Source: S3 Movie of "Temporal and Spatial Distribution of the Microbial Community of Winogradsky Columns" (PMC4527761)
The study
The authors fill clear acrylic containers with pond sediment (Sunset Lake, New York), keep them under light, and follow how the mixed microbial community develops, using 16S rRNA gene sequencing of columns and time-lapse photography of a flat panel.

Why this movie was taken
A thin flat panel (12 x 24 inches, 0.25 inch gap) gives a flat plane of focus with little glare. Sediment enriched with leaf litter, calcium sulfate and carbonate was poured first, then unenriched sediment, which pushed the enriched sediment to the right and top. The panel stood at room temperature under fluorescent lamps. This is a zoom on its top right side: one colour photograph every 24 h, covering 85 days. No stain is used; colours are natural. The authors attribute green to pigmented colonies, likely Cyanobacteria, orange to probable iron oxides, and darkening of enriched sediment to hydrogen sulfide production. The panel leaked some water early in this period and was clamped. Three days of images are missing. No scale bar.

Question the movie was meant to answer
How does visible microbial growth at the panel surface change over weeks, where, and in what spatial pattern?

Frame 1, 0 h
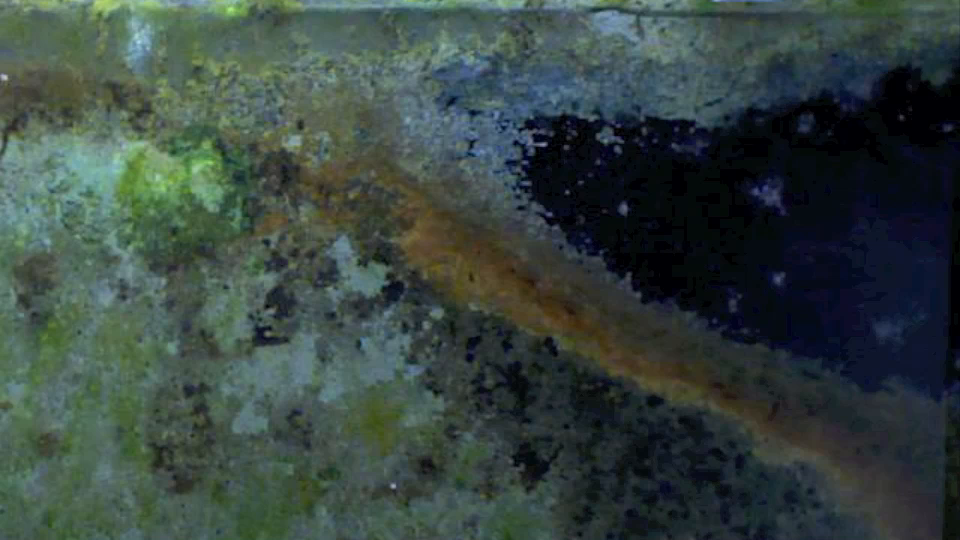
The panel holds a mixed pond-sediment community living on opposing chemical gradients. In Winogradsky columns generally, phototrophs such as cyanobacteria fix carbon and release oxygen where light reaches them, while fermenters break down buried litter and feed sulfate reducers, which use sulfate as an electron acceptor and release hydrogen sulfide. Sulfide and ferrous iron diffuse outward, precipitating together as black iron sulfide or being oxidized where they meet oxidants. The movie asks where these guilds expand or retreat over 85 days.

The community is already strongly zoned, so this clip starts well after colonization. The wedge of enriched sediment at upper right is almost uniformly blackened, consistent with intense sulfate reduction fuelled by litter and calcium sulfate. Its edge is ragged and speckled, bordered by a paler rim where sulfide is probably scarcer or being oxidized. Outside that rim runs a diagonal band of probable iron oxides, suggesting that ferrous iron meets oxygen or another oxidant along this boundary, with or without iron-oxidizing bacteria. In the unenriched sediment, a dense pigmented colony, likely cyanobacteria, sits at upper left amid thinner growth, while small dark spots below the band probably mark local sulfide-producing pockets. Colour alone cannot identify the organisms.

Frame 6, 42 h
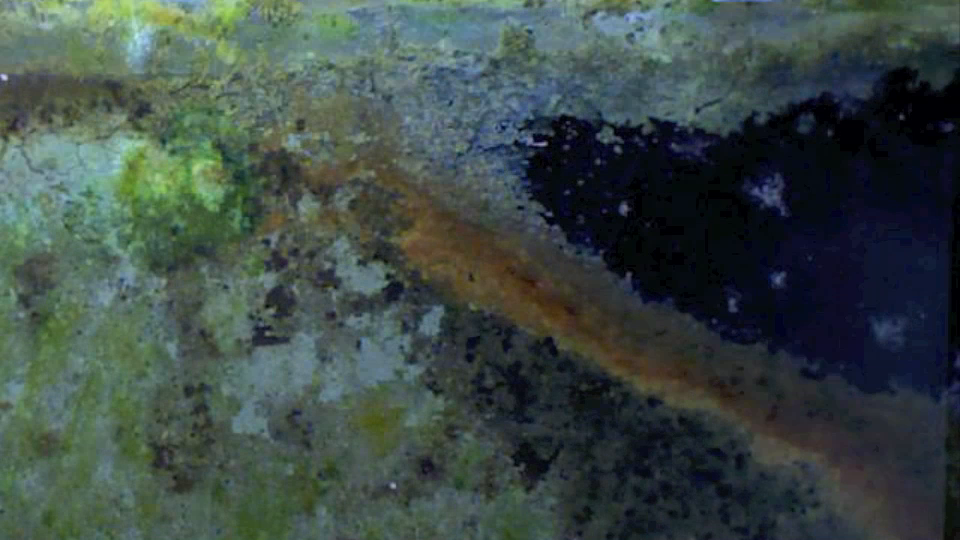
The community's main guilds hold their ground while the panel loses its overlying water. The sulfide-blackened wedge and the iron-oxide band keep their outlines, and the green colony shows no clear expansion. This suggests that sulfide supply and its removal at the margin are roughly balanced over about two days, or that any growth is too slow to see.

The sediment above them is less stable. Short dark fissures beside the wedge's tip lengthen by 17 h, then by 42 h fine cracks spread through the pale rim and above and left of the green colony, as the dark line of the water surface above the sediment disappears. The whole-panel movie shows the water surface drop toward the sediment in this same photograph, so the cause is very probably the reported leak: draining water lets the upper sediment settle and shrink. Gas may contribute, because falling water level lowers pressure and releases bubbles from lake sediment (PMC6445499). If the cracks admit air, oxygen could penetrate deeper and oxidize sulfide at the wedge's upper edge, though no clear retreat shows yet.

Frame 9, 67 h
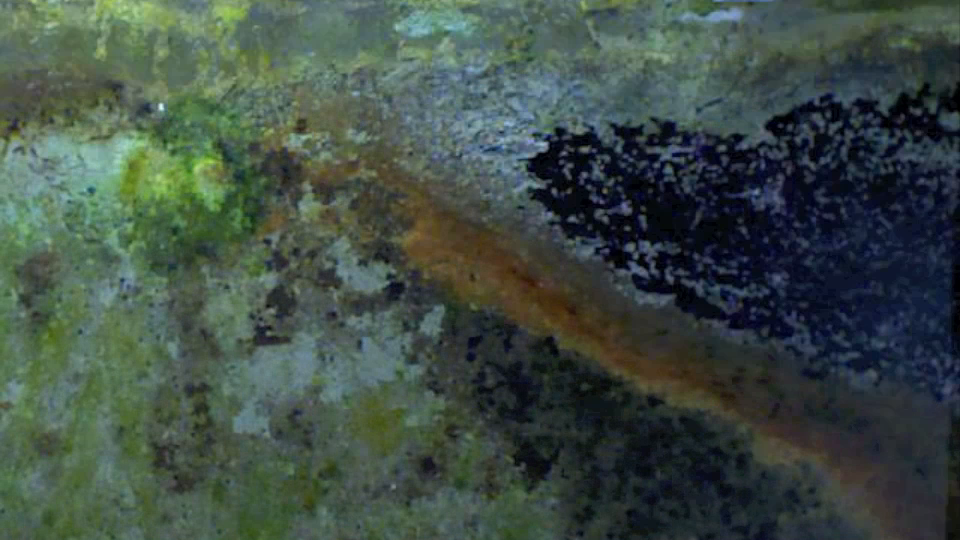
The sulfide-blackened zone breaks into a mosaic within one daily photograph: pale, grain-sized flecks appear through most of the wedge, densest toward its upper and lower margins, and the dark share of the wedge falls by about half while its overall outline largely persists. Oxygen diffusing in from the rim should bleach iron sulfide as an advancing front, so scattered, near-simultaneous paling points to a physical disturbance. In the whole-panel movie the clamps first appear in this same photograph and the water surface is back near its earlier height, so squeezing the panel and refilling it probably opened small voids or gas pockets, or changed the sediment's contact with the wall. If air or oxygenated water entered, iron sulfide there could also oxidize. A bloom of pale sulfur-oxidizing bacteria is possible but less likely at this speed and extent.

Several cracks around the green colony also become faint, which fits rewetting or compression. The colony and iron-oxide band barely change, so the disturbance has not visibly displaced these zones. Whether the flecks re-blacken will show if sulfate reducers remain active there.

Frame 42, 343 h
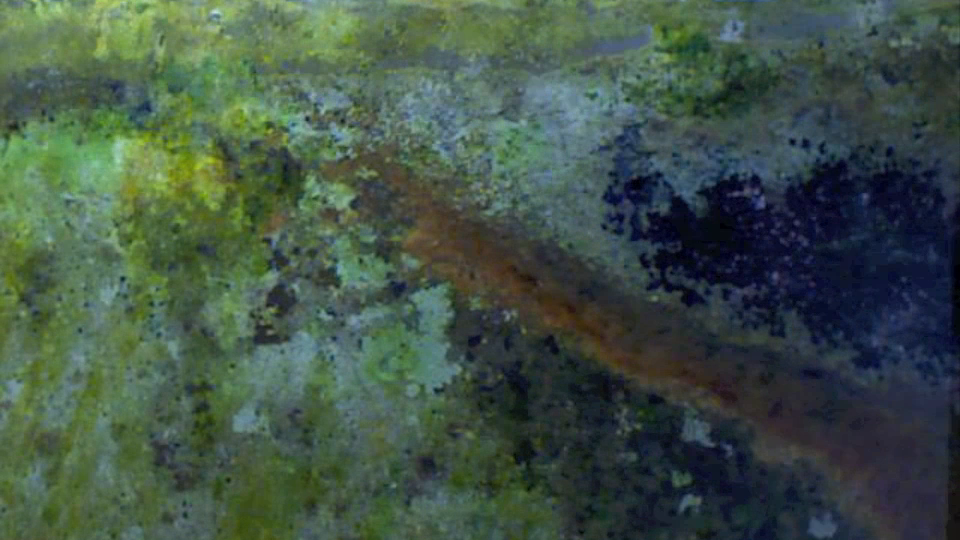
The balance at the wedge tips toward oxidation: the sulfide-blackened zone loses ground from its tip and upper margin. The tip fades to blue-grey by 117 h and is largely pale by 201 h, after which the upper edge breaks up and recedes. This directional loss suggests that oxidants entering from the rim now consume iron sulfide faster than sulfate reducers renew it, although local exhaustion of litter could contribute. Some flecks in the core darken again by about 117 h, so sulfide production probably continued there at first, but the core also thins by 343 h; a few pinkish flecks persist, their identity uncertain.

Phototrophs meanwhile expand. A new green colony, likely cyanobacteria, becomes visible above the wedge by about 142–167 h and thickens until about 290 h, while green spreads into the pale rim and pale patches below the iron-oxide band. The older colony yellows and loses its compact outline. The tip's fading and this greening begin within about two days of each other, and the whole-panel movie shows the water raised further over the same days, so leak-admitted air, fresh oxygenated water and photosynthetic oxygen cannot be told apart as the trigger. The iron-oxide band stays in place.

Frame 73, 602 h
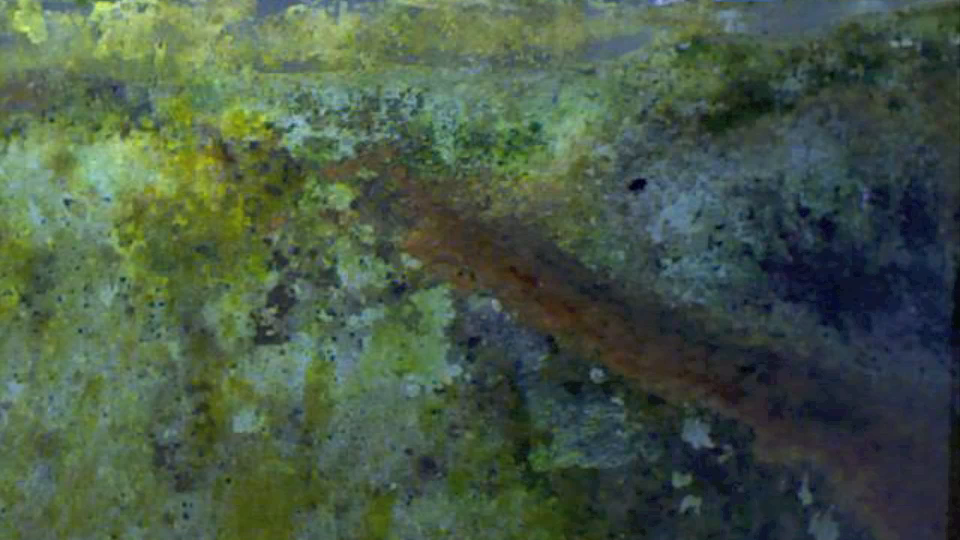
The sulfide-blackened zone collapses at the wall, with black iron sulfide now being lost well inside the wedge. Its upper margin becomes deeply notched by 426 h, islands detach and shrink through 560 h, and by 602 h mainly a diffuse blue-black remnant is left deeper in the wedge. Loss from the edges still favours oxidants moving inward, probably helped by falling sulfide production as litter runs down. The cleared sediment turns pale grey rather than rusty, so its iron may be too sparse to show as oxide, or may have left as ferrous iron or become pyrite. One compact black spot persists, perhaps around a litter fragment that still fuels sulfate reducers.

Phototrophs, likely cyanobacteria, spread through the rim and along the top of the wedge; some rim growth later turns yellow-brown, through ageing or iron staining. Their oxygen could reinforce the retreat. Below the largely stationary iron-oxide band, a pale streaked sheet with a sharp lower edge and a green end appears over dark sediment by 393 h and spreads through 602 h. Its creased texture fits a wall film lifting off the sediment, perhaps over gas, better than iron sulfide bleaching in place.

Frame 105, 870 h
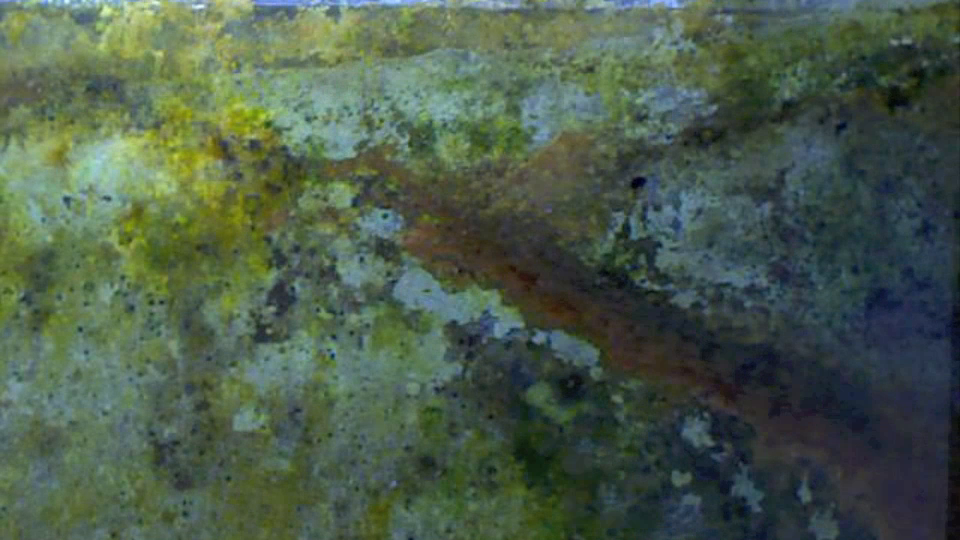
Oxidized iron now accumulates where the wedge's tip and upper margin used to be. The yellow-brown rim turns orange by 694 h and sharpens through 736 h into a second arm meeting the original iron-oxide band. This supports iron staining over ageing phototrophs as the cause of the earlier yellowing, and shows that cleared sediment is not uniformly too iron-poor to rust. Ferrous iron released as sulfide runs out probably diffuses toward oxygen from the green layer above and precipitates there; in coastal sediments, iron freed as iron sulfide dissolves likewise forms an oxide layer where it meets oxygen (PMC11021937). The wedge's blue-black remnant keeps fading, to faint patches by 870 h, while the compact black spot persists.

Phototroph cover becomes patchier. The creased sheet below the original band shrinks within one photograph at 644 h, too fast for regrowth, so it probably settled or tore away. From about 719 h, pale sharp-edged patches appear beneath that band and merge into a strip; others open above the new arm and in the wedge, replacing some green growth. Their flake-like borders suggest biofilm peeling or grazing, although pale sulfur-oxidizing mats or elemental sulfur remain possible. Below the strip, dark green growth, likely cyanobacteria, fills part of the area the sheet had covered.

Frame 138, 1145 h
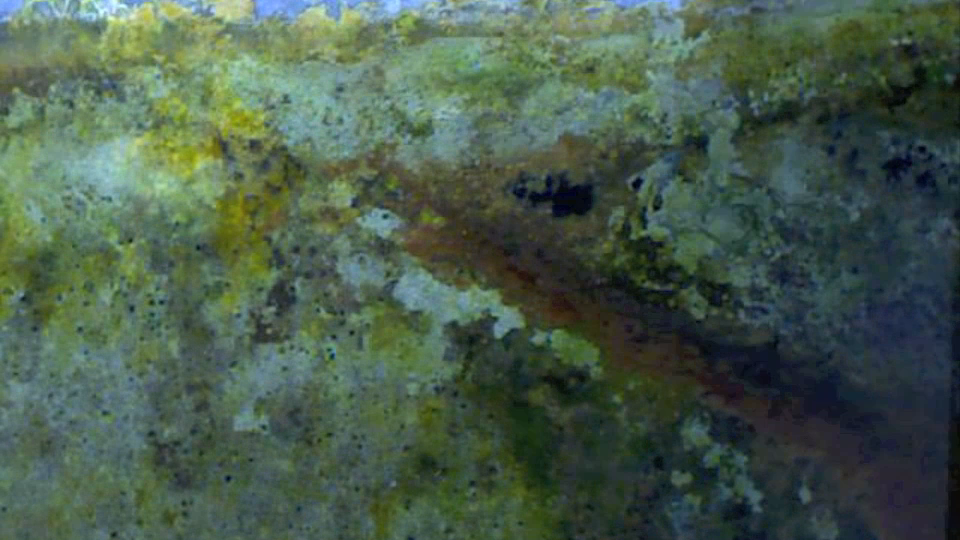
Dark centres reappear inside the newly rusted sediment. A faint dark speck in the second iron-oxide arm at 961 h becomes a distinct spot by 1003 h, then enlarges and joins satellites into an irregular patch by 1145 h. Sulfate reducers in an anoxic pocket, perhaps fed by litter or dying phototrophs, could do this by reducing iron oxide and precipitating black iron sulfide. A small void opening behind the wall would look alike, and manganese oxide could also be black. At the wedge's upper margin, another dark patch grows from about 895 to 995 h and has faded by 1045 h; such reversal is what iron sulfide made and then reoxidized would do, though a gas pocket could also open and close. The older compact spot shrinks slightly, and new black specks cluster deeper in the wedge from about 1095 h, so darkening is now scattered instead of forming one zone.

Phototrophs, likely cyanobacteria, colonize the cleared wedge: its pale patch greens and wrinkles by 1053 h, then spreads as a lobed film. Wrinkling suggests a cohesive mat, perhaps lifted by gas. The lower end of the pale strip also greens, fitting regrowth on bared surface. The old yellow colony and much of the unenriched sediment lose pigment, so cover is being redistributed.

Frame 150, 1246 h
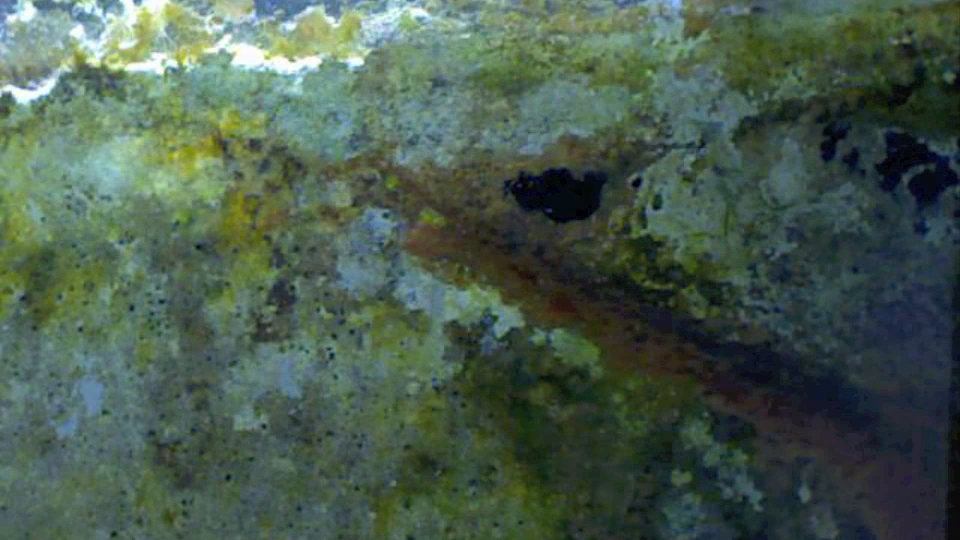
The wedge's dark centres grow faster while remaining separate, instead of restoring the old continuous zone. In the rusted arm, the black patch fuses with its satellites and its fully dark area grows nearly fourfold between 1145 and 1246 h; the cluster deeper in the wedge darkens over about five times its earlier area, merging into larger patches. Local sulfate reducers making black iron sulfide where organic matter and iron coincide could do this, fed by litter or dying biofilm. But the arm patch fills in and its margin becomes rounder and crisper, which fits material coming away from the wall at least as well, and manganese oxide is not excluded.

Between 1179 and 1196 h, the biofilm coating the wall above the unenriched sediment is abruptly stripped, leaving yellow remnants between bright gaps, then stays stable. In the whole-panel movie the water surface, which had been sinking for weeks, jumps upward in the same photograph while the sediment edge stays put. Water was therefore probably added, and the filling tore film from the wall: a physical disturbance, not growth or sediment collapse.

The wedge's phototroph mat changes its creases repeatedly, supporting a flexible, loosely attached film. Small grey patches opening in the unenriched sediment suggest further peeling or grazing.

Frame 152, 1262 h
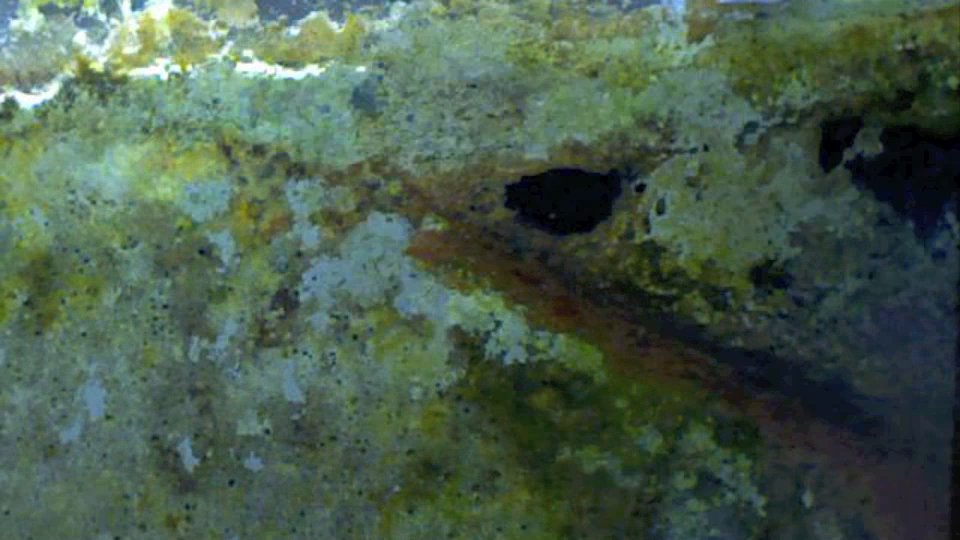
Bare patches on the wall and dark areas in the wedge both expand over the roughly four days that fall between these photographs; the clock in the whole-panel movie jumps by about 95 h here, so the missing images belong to this step. The wall-attached biofilm loses cover in many places: the grey area at the upper end of the pale strip expands and joins its neighbours, new sharp-edged patches open within the yellow colony, and more appear in the unenriched sediment. Peeling or grazing fits this scattered, angular loss better than a diffusing chemical front. The iron-oxide bands keep their form, so the sediment itself has probably not slid.

The fully dark area of the rusted-arm patch doubles, and the deep cluster more than triples, fusing into a nearly solid expanse around a strip of surviving pale film; a third dark opening appears low in the wedge. The deep cluster was already enlarging almost twofold per day, so its growth over the gap is not abrupt and does not argue against sulfate reduction. The smooth, crisp edges are the better clue: they suggest detaching film that exposes sulfidic sediment or cavities behind it, with new iron sulfide as a possible contributor.

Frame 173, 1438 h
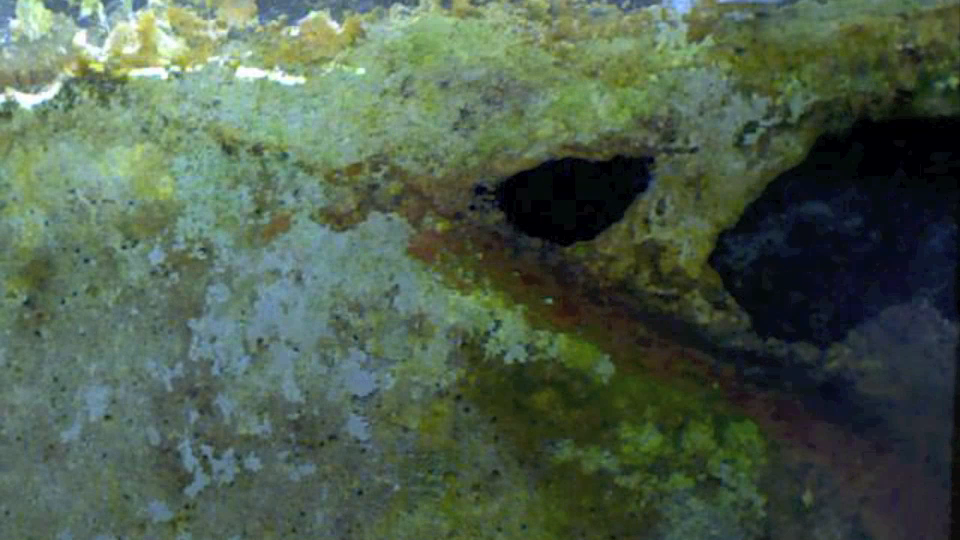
The wedge probably hollows out behind the wall, as its phototroph film and underlying sediment are lost. The small dark opening low in the wedge widens from 1288 h and joins the main black expanse by about 1380 h. This isolates an island of film that shrinks by 1405 h and is gone by 1438 h, while the cavity in the rusted arm also keeps enlarging. The remaining edges are smooth and concave, and faint texture inside looks recessed and keeps its place once exposed, so cavities fit better than black iron sulfide spreading through intact sediment. Film peeling from a black, sulfidic layer just behind it could look similar, so the depth of the hollow is uncertain. Litter decay, trapped fermentation gas or settling could all create the space.

The film bridging the two cavities persists but turns yellow-brown, perhaps through iron oxidation or ageing. Elsewhere, pale patches spread and merge through the unenriched sediment, supporting continued peeling or grazing, while growth below the stationary iron-oxide band becomes brighter green by 1438 h, so phototrophs, likely cyanobacteria, still thrive locally.

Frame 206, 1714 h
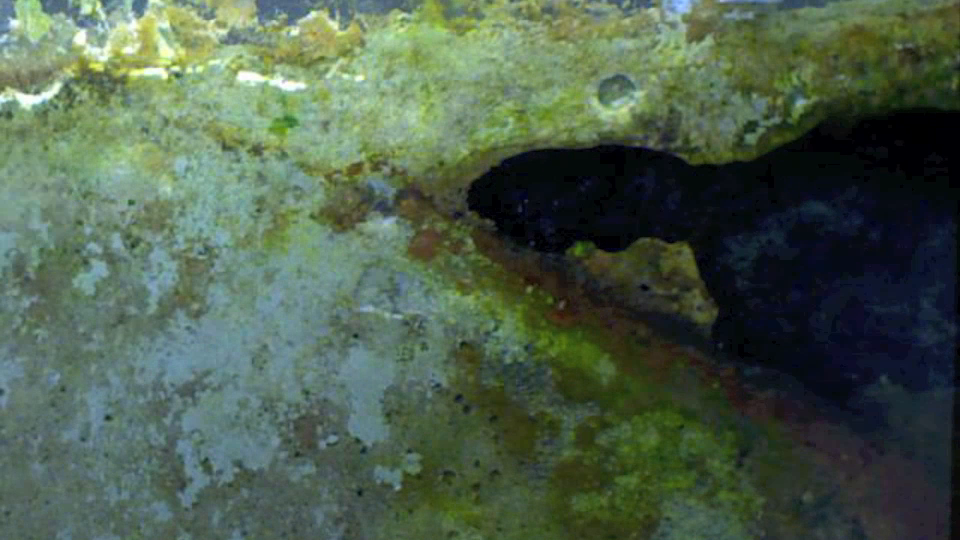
The hollows in the wedge merge as the bridge of film and sediment between them fails. Small holes open within the bridge by 1513 h, its upper part is only a strand at 1572 h, and by 1622 h it is gone. Perforation before rupture fits a weakened sheet losing support, through decay, grazing or trapped gas, and supports cavities over spreading iron sulfide. The large hollow also extends downward, while the bridge's base survives as a yellow-brown stump, perhaps stiffened by iron oxide. Faint pale specks show inside the first cavity from about 1664 h, possibly the first colonists or mineral grains on its exposed surface.

Phototrophs, likely cyanobacteria or algae, found compact new colonies: one brightens on the first cavity's lower lip, another in the rim above the junction of the iron-oxide arms, perhaps where space or nutrients were freed. A round grey patch with a pale border appears in the rim by about 1563 h and enlarges through 1714 h, possibly a gas bubble or a grazed clearing.

Cover loss now also reaches that junction, where grey patches interrupt the rust from 1672 h, and the greened strip below. Below the junction, wall film creases and gains a bright lower edge from 1689 h, so part of it is probably lifting. Most of the original band stays in place.

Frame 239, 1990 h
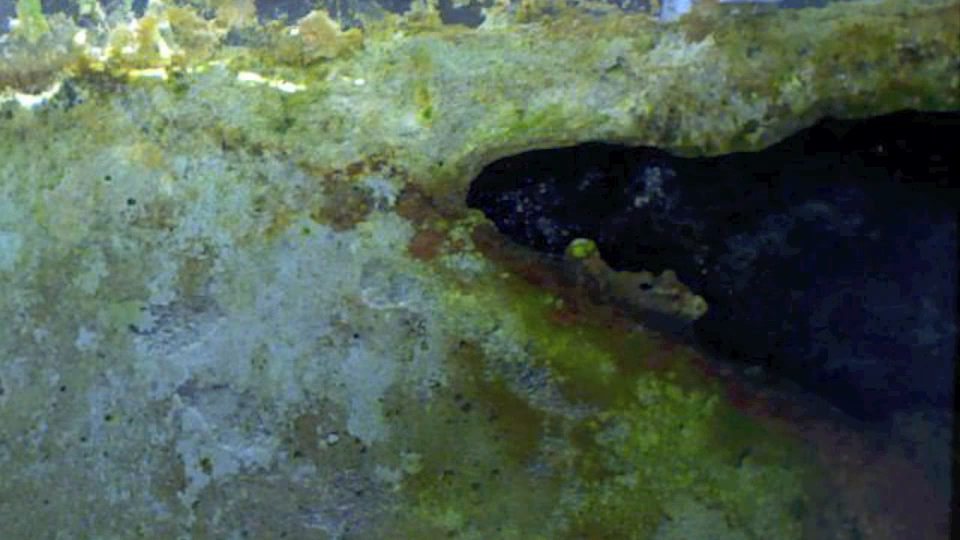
The last of the bridge crumbles while microbes probably colonize the hollow. Its yellow-brown stump perforates near the upper edge by 1839 h and loses that part by 1915 h, leaving a low ridge. Holes before loss again suggest decay or grazing weakening a thin sheet, so any iron oxide there only delayed the failure. The compact colony on the lip, likely cyanobacteria or algae, swells into a bright green knob, perhaps with trapped oxygen rounding it.

Inside the first cavity, the faint pale specks and a cluster brighten and multiply throughout the interval. Colonies on the wall or the cavity's back surface could do this, perhaps sulfur oxidizers or fungi, but mineral deposits are possible.

The round rim patch enlarges until about 1764 h, then shrinks over roughly nine days to a small dark notch. Its round form, pale border and crumpling upper edge favour a slowly emptying gas bubble over a grazed clearing, though regrowth could help close it. The compact green rim colony darkens and fades gradually, and is gone by about 1990 h, so it probably died back or was grazed. In the unenriched sediment, creased film repeatedly lifts and relaxes: a patch below the junction swells by 1739 h, flattens by 1839 h and creases again by 1940 h, and a larger wrinkled area opens by 1965 h. Reversal over days fits flexible film over gas or water pockets, while green growth persists below the stationary iron-oxide band.

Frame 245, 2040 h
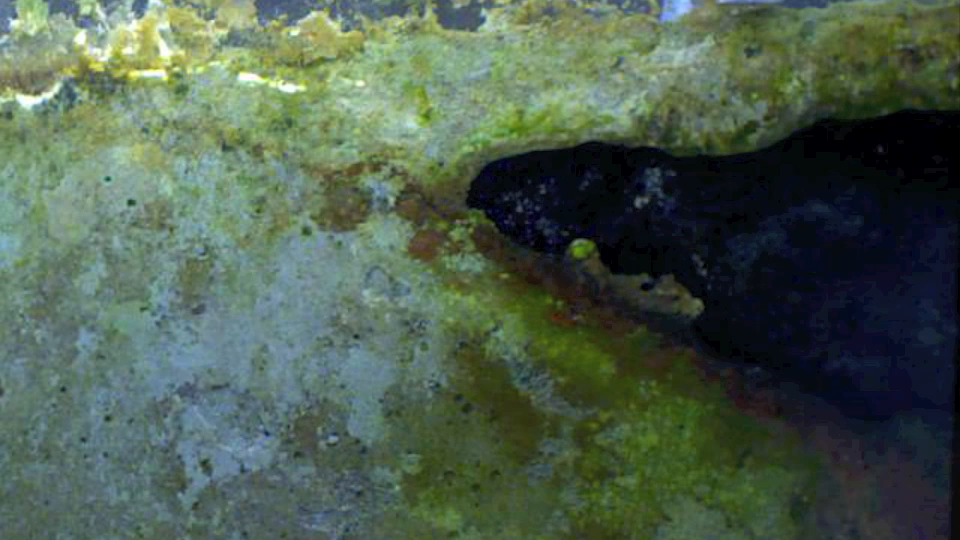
Some of the wall film in the unenriched sediment settles back into contact with the panel, as expected if the wrinkled grey areas are lifted sheets over gas or water pockets. The newest wrinkled area contracts by 2015 h and is almost gone by 2040 h, leaving a small dark remnant and a smooth surface. The grey patch below the junction of the iron-oxide arms also shrinks. Regrowth seems too slow to erase creases within two daily photographs, whereas escaping gas or rewetting could let a flexible film relax. Other creased sheets lower in the unenriched sediment remain, so the release is local and not a change across the whole panel.

The wedge's hollow stays nearly unchanged, with its ridge and green knob intact, so collapse has paused for now. Pale specks near the ridge's free end become clearer from 2015 h, extending the possible colonization of the cavity, though mineral deposits remain possible. The iron-oxide bands also hold their place, so this movement is confined to the surface film.

